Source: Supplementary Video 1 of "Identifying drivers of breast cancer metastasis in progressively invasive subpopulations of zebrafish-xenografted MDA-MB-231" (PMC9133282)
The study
The authors inject human MDA-MB-231 breast cancer cells into the yolk sac of 2-day-old zebrafish embryos, recover the cells that reach the tail, and grow them in culture. One round of this gives the F1 population and a second round gives F2. They compare these with the unselected parental cells in shape, gene expression and behaviour in a 3D matrix.

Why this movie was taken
It puts two of these populations together in the same clusters. F2 cells carry RFP (red) and parental cells carry GFP (green). They were clustered together in suspension and then embedded in a 3D extracellular matrix of collagen I and basement membrane material; no zebrafish is present. The fluorescence is overlaid on a grey image that looks like transmitted light. Single panel, no printed clock; the recording covers 0 to 24 h in 29 frames (roughly 50 min apart if evenly spaced). The white scale bar is unlabelled in the movie; the matching figure gives 100 µm.

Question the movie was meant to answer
When the two populations share a cluster, how does each behave in the surrounding matrix over time, and where are red and green cells located?

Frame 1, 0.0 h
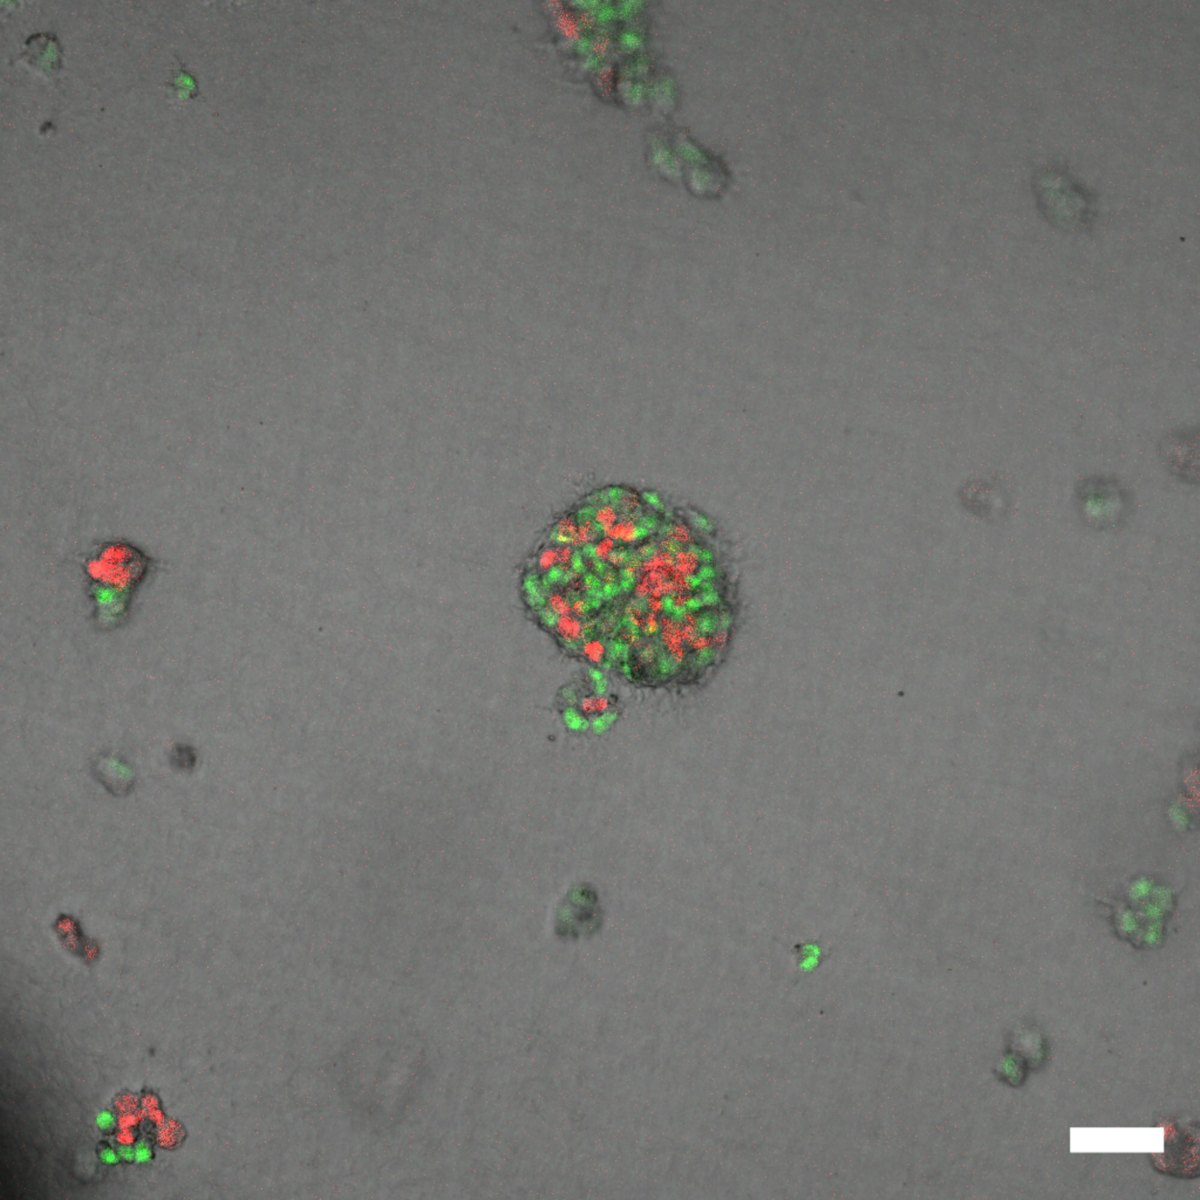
Two populations of one human breast cancer line share these clusters: parental MDA-MB-231 cells, marked by GFP, and F2 descendants, marked by RFP and selected by two rounds of reaching the zebrafish tail. MDA-MB-231 is a mesenchymal-like line with little E-cadherin, so its cells generally hold together weakly. In collagen-rich gels such cells typically invade by extending actin-driven protrusions, gripping fibres through integrins, pulling with actomyosin and, where pores are tight, cutting matrix with proteases such as MT1-MMP. Laminin-rich basement membrane material adds other adhesion cues. The co-culture asks whether F2 cells leave differently from parental cells, whether either leads or follows, and whether the two sort apart within a cluster.

For now the cells are still gathered in clusters and no strand of cells has entered the gel. The main cluster, roughly 200 µm across, is compact and rounded, with parental and F2 cells intermingled in small patches; both reach the edge, though parental cells occupy much of it. Fine, hair-like projections already fringe its rim, probably early protrusions probing the matrix or fibres under tension; their owners cannot be identified. A small mixed cluster touches its lower side, and scattered smaller groups vary in composition, several of them out of focus.

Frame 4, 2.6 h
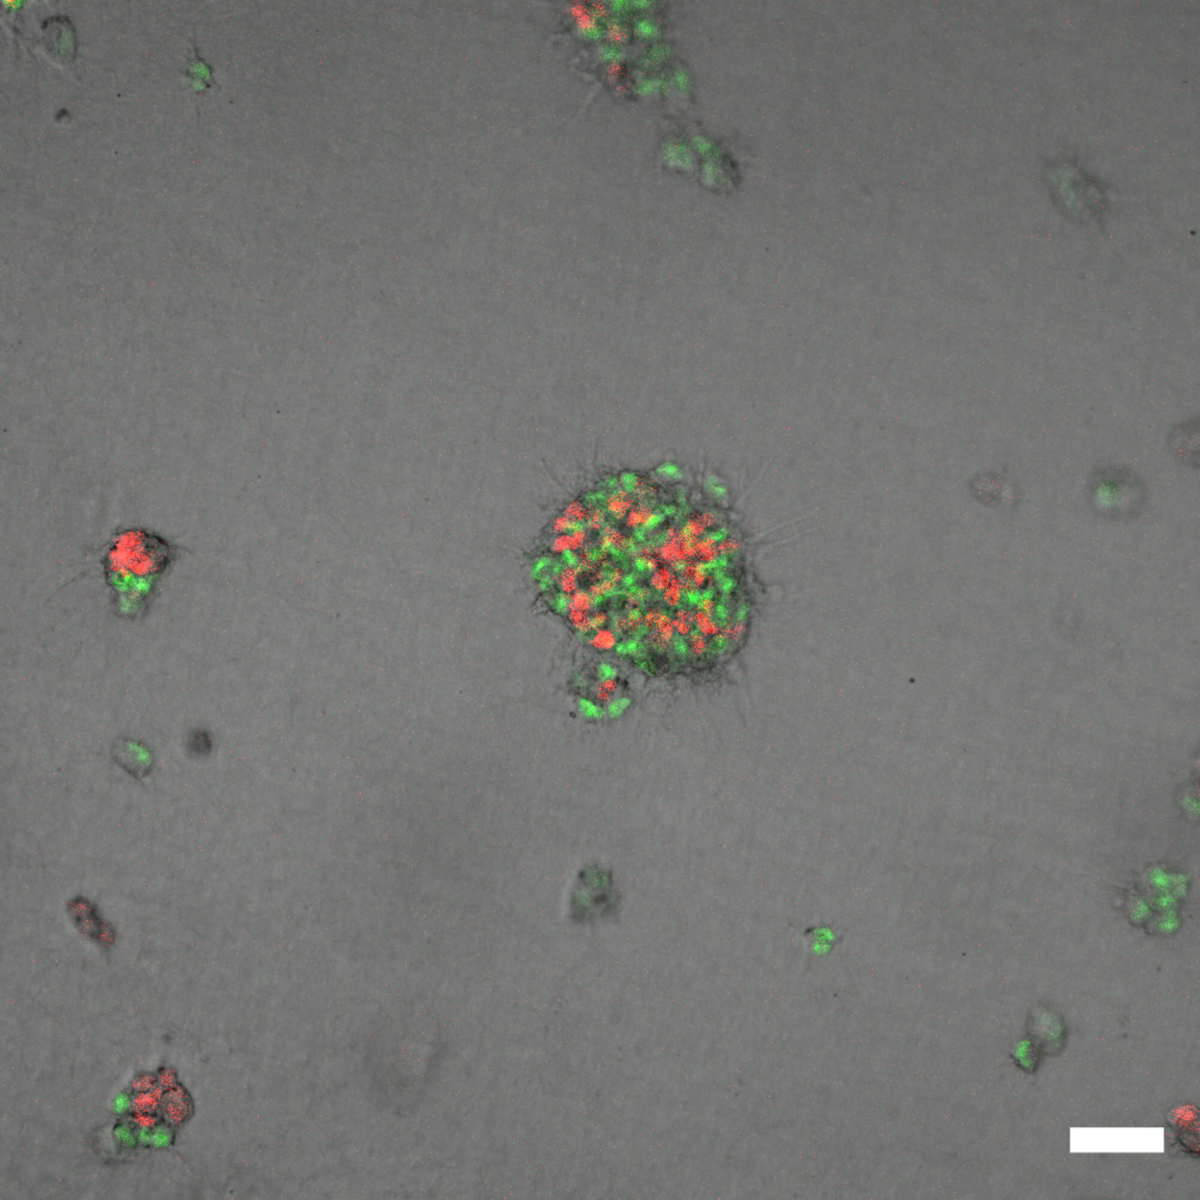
The main cluster is engaging the gel: its rim has gone from short fringe to many thin radial extensions, the longest reaching several tens of micrometres on the side facing away from the small attached cluster. They lengthened mainly after the first hour. Such length suggests that some are collagen fibres pulled straight by actomyosin traction as well as cell protrusions; transmitted light cannot separate the two. Several smaller groups, including one F2-parental pair of patches, also put out fine processes, so this does not require a large cluster.

The first cells to bulge outward are parental: two on the upper rim moved roughly 15–20 µm beyond their starting positions relative to the cluster, but remain close to it. That is too few to call them leaders, especially as parental cells were already abundant at the edge. Inside, F2 patches have shifted locally and some cells look more elongated, yet the populations remain intermingled. The whole field moves together, so that shared displacement is not migration.

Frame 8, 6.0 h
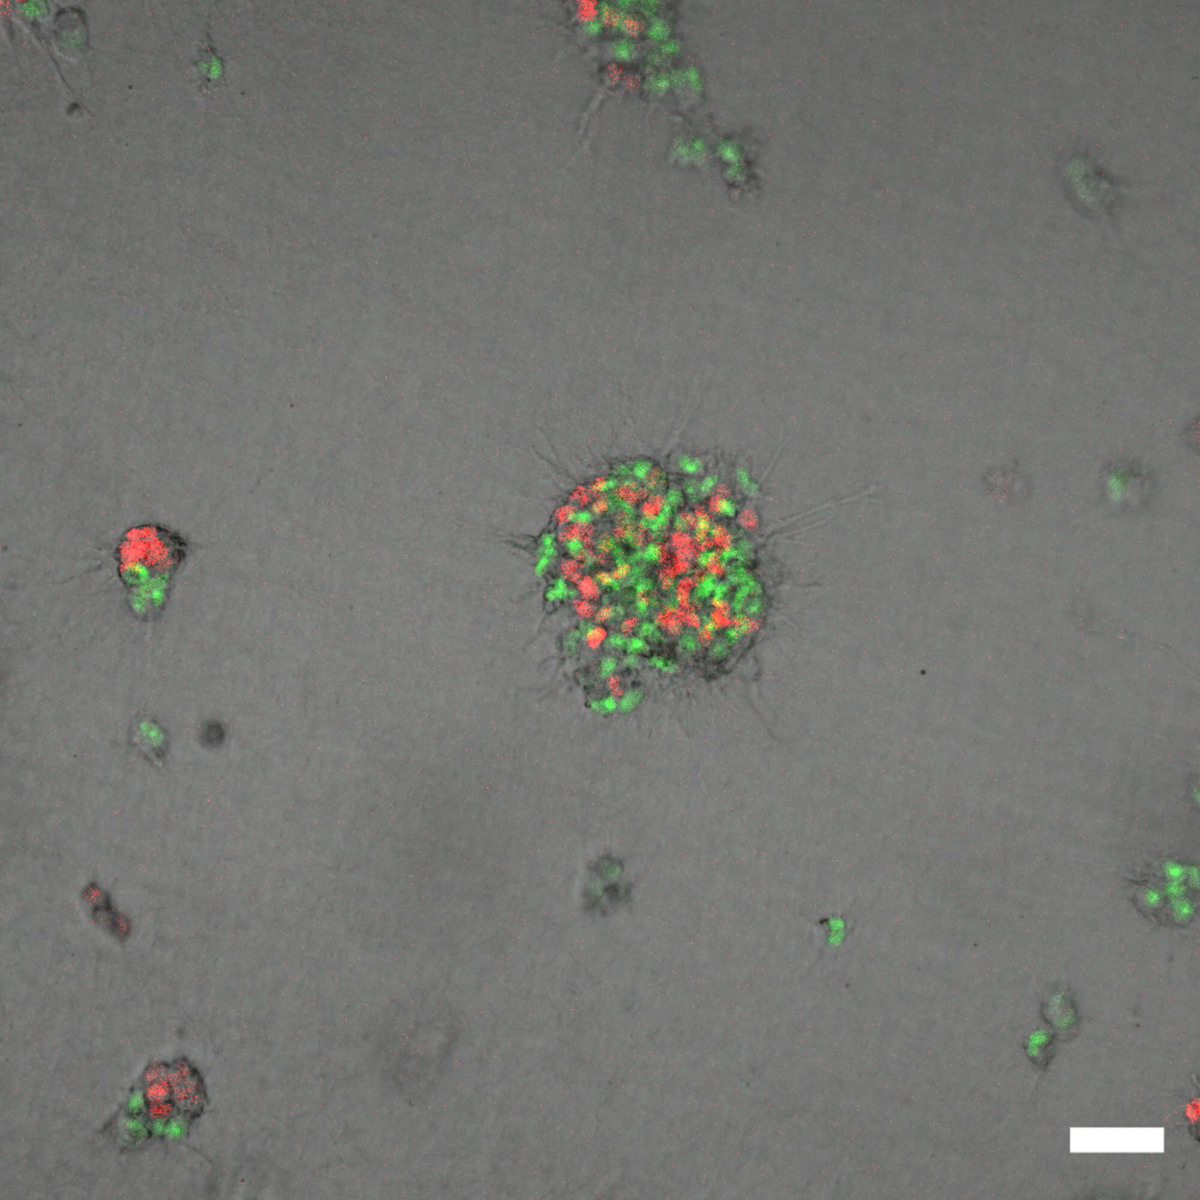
The main cluster is now reaching well into the gel while its cell bodies stay behind. On the side facing away from the small attached cluster, the longest pair of extensions now reaches roughly 125 µm. After allowing for field drift, their tips advanced about 50 µm, averaging close to 15 µm/h. That progressive advance and a slightly thickened tip favour true cell protrusions, probably built by actin and microtubules and anchored by integrins, although aligned collagen may guide them.

The cluster has broadened modestly, and low-fluorescence cell material partly fills the notch toward its small neighbour, suggesting loosening and spreading rather than escape. The neighbour's own cells have hardly moved, so it is the main cluster that is spreading across. The two bulging parental cells remain at the rim. An F2 cell has become distinct there by about 4.3 h, near the base of the long extensions, but the label does not trace into them, so ownership is unresolved. Neither population clearly leads, and both remain intermingled. Several smaller groups also lengthen processes, while the F2-parental pair keeps its two separate patches.

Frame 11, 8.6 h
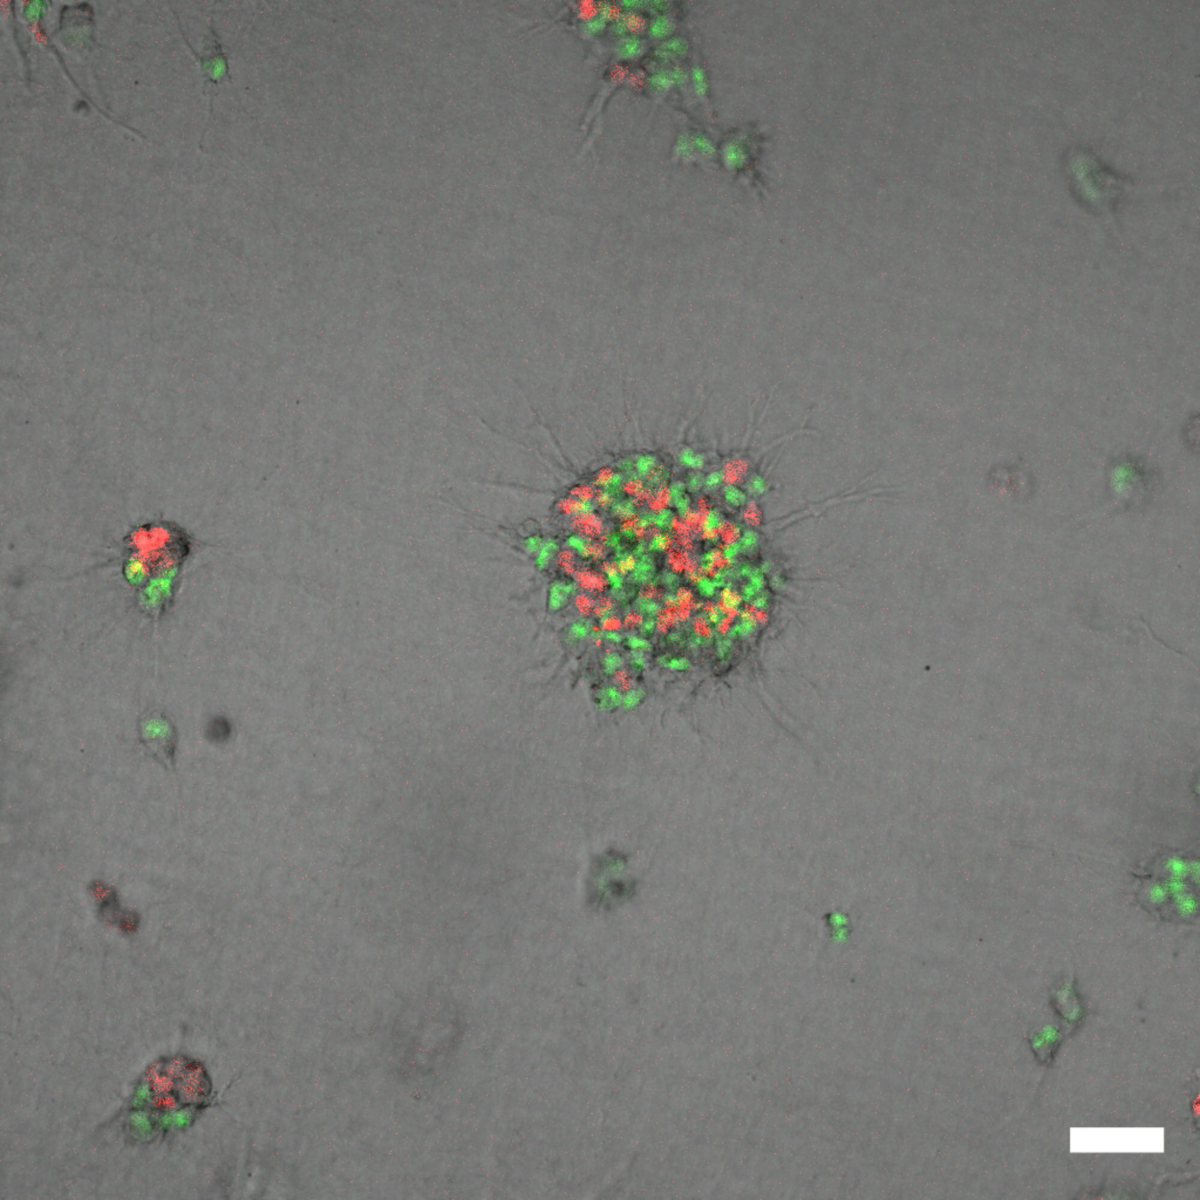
The cluster is moving from probing to the first outward shifts of cell bodies, and both populations take part. On the flank opposite the long extensions, a couple of parental cells have edged about 15–20 µm outward at the base of a bundle of processes. On the upper shoulder near those extensions, an F2 cell now sits at the rim, probably moved about 25 µm from just inside, although a focus change could contribute. None has detached.

The original long pair has slowed, gaining only about 10–15 µm, and its tip now looks frayed; probably it is branching to re-probe fibres. Meanwhile other parts of the rim have lengthened their extensions, so outreach is now nearly all around.

Away from the main cluster, an isolated parental cell has grown thin processes in opposite directions, showing that parental cells can build them unaided. In the upper corner group, a process has lengthened greatly, with F2 signal near its base, but ownership there is uncertain.

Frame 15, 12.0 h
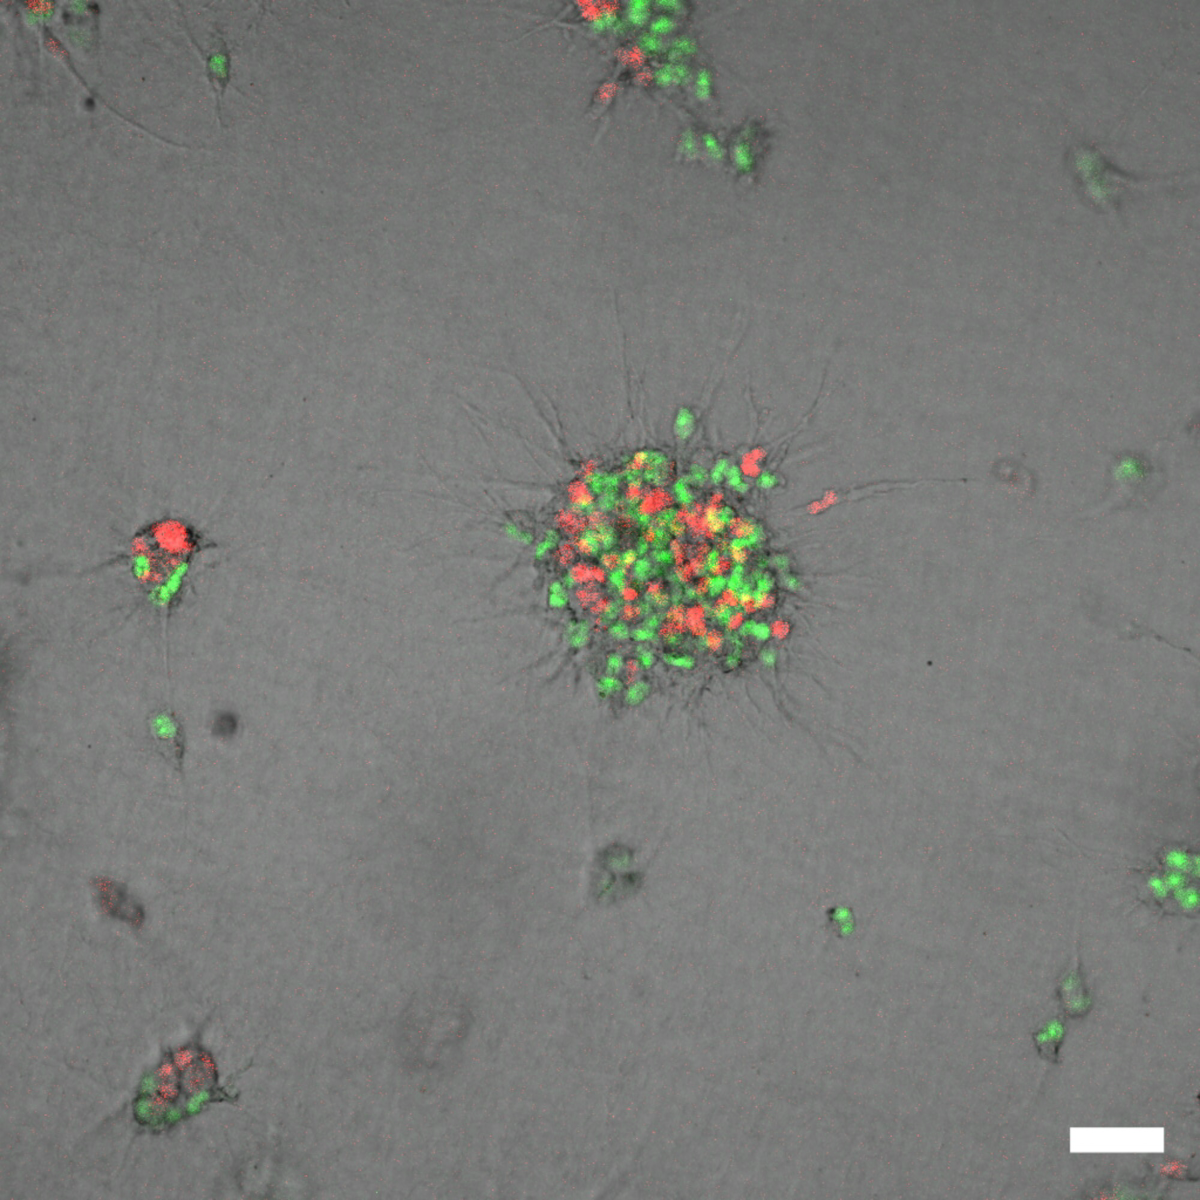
The first cells are now leaving the main cluster, from both populations, but an F2 cell goes farther and faster. It elongated at the rim beside the long pair of extensions until about 10.3 h, then ran outward along them, covering about 65 µm by 12.0 h at roughly 30–50 µm/h and leaving a gap behind. Its label now lies at the base of the pair, whose tip has advanced another 70–80 µm. The pause at 8.6 h was therefore temporary, and this F2 cell very probably owns at least part of the pair: a front anchored by integrins, then actomyosin pulling the body and nucleus forward. Following fibres aligned by other cells remains possible.

A parental cell has also separated from the upper rim, but moved only about 40 µm and slowed after 10.3 h; another advances along the opposite bundle. In the upper groups, F2 label has shifted along processes, consistent with F2 ownership there too. One fast leaver does not establish leadership, and the core remains intermingled.

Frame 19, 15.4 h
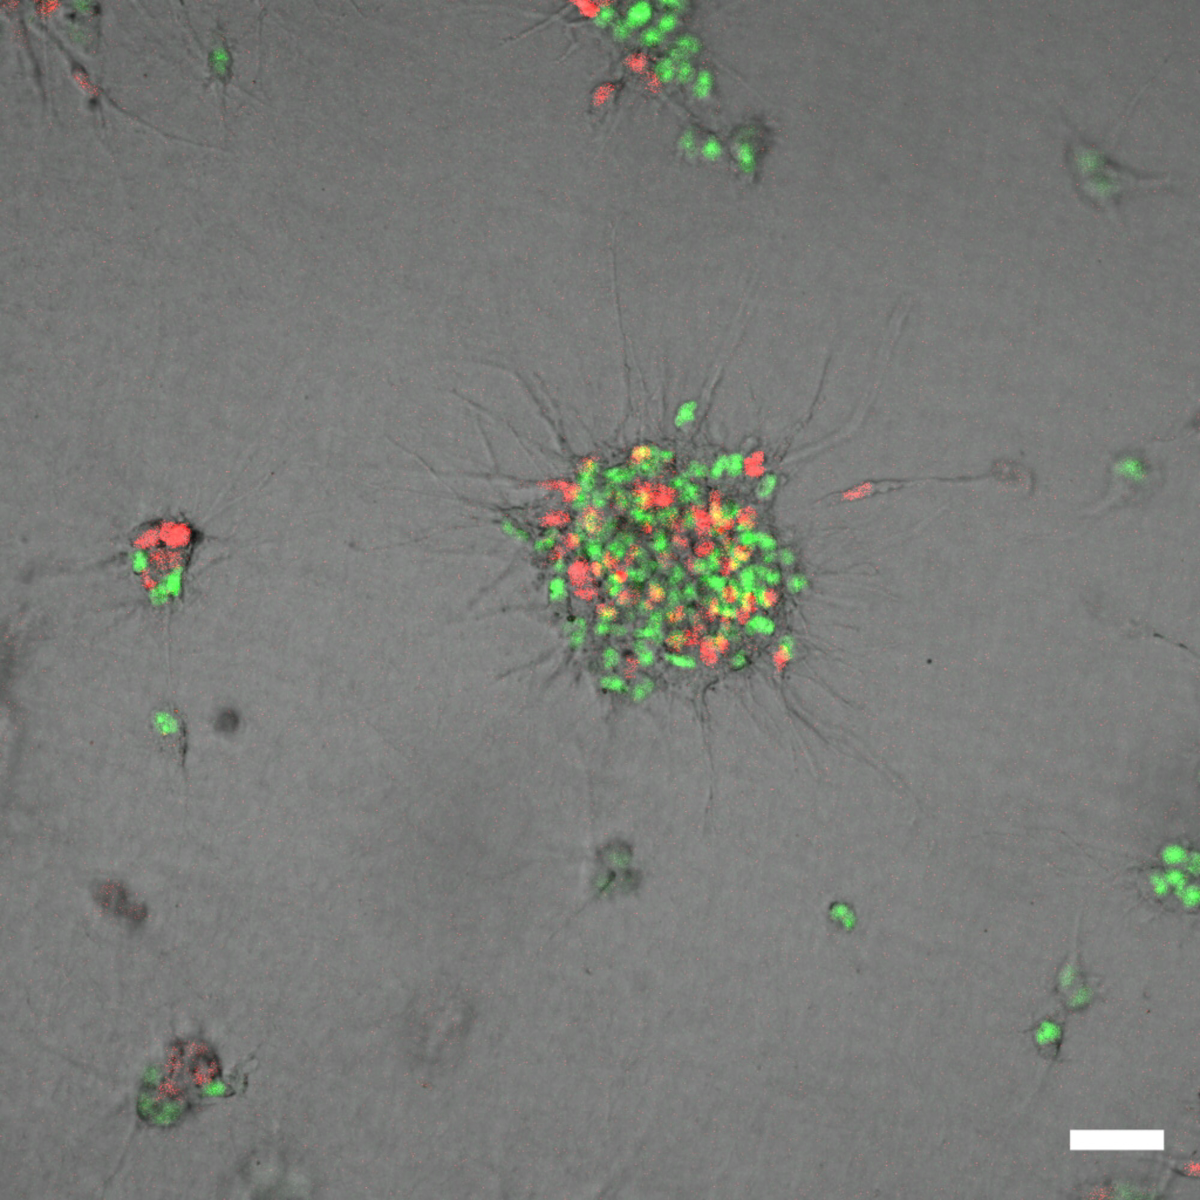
The cells are extending into the gel faster than their bodies follow. The leading F2 cell has slowed from its earlier run to roughly 10 µm/h, moving about 40 µm in small, continuous steps. It stays elongated behind its long process, which now meets or overlaps an out-of-focus isolated cell; contact is unproven. Body and process advancing together strengthen the case that this cell owns it. The slowing probably reflects passage of the nucleus through tight pores, or changing grip.

The parental cell that separated gained only about 7 µm, and the one on the opposite bundle barely moved. By contrast, F2 cells near that bundle now project from the rim, one newly stretched outward. On the lower rim an F2 cell has just slid about 35 µm past its parental neighbour since 14.6 h, and an F2 cell in the upper corner group travelled about 45–50 µm along its process. This leans toward greater F2 motility, but on few cells.

Several rim extensions lengthened by about 50–80 µm, mostly of unknown ownership. The core remains intermingled, with no clear sorting.

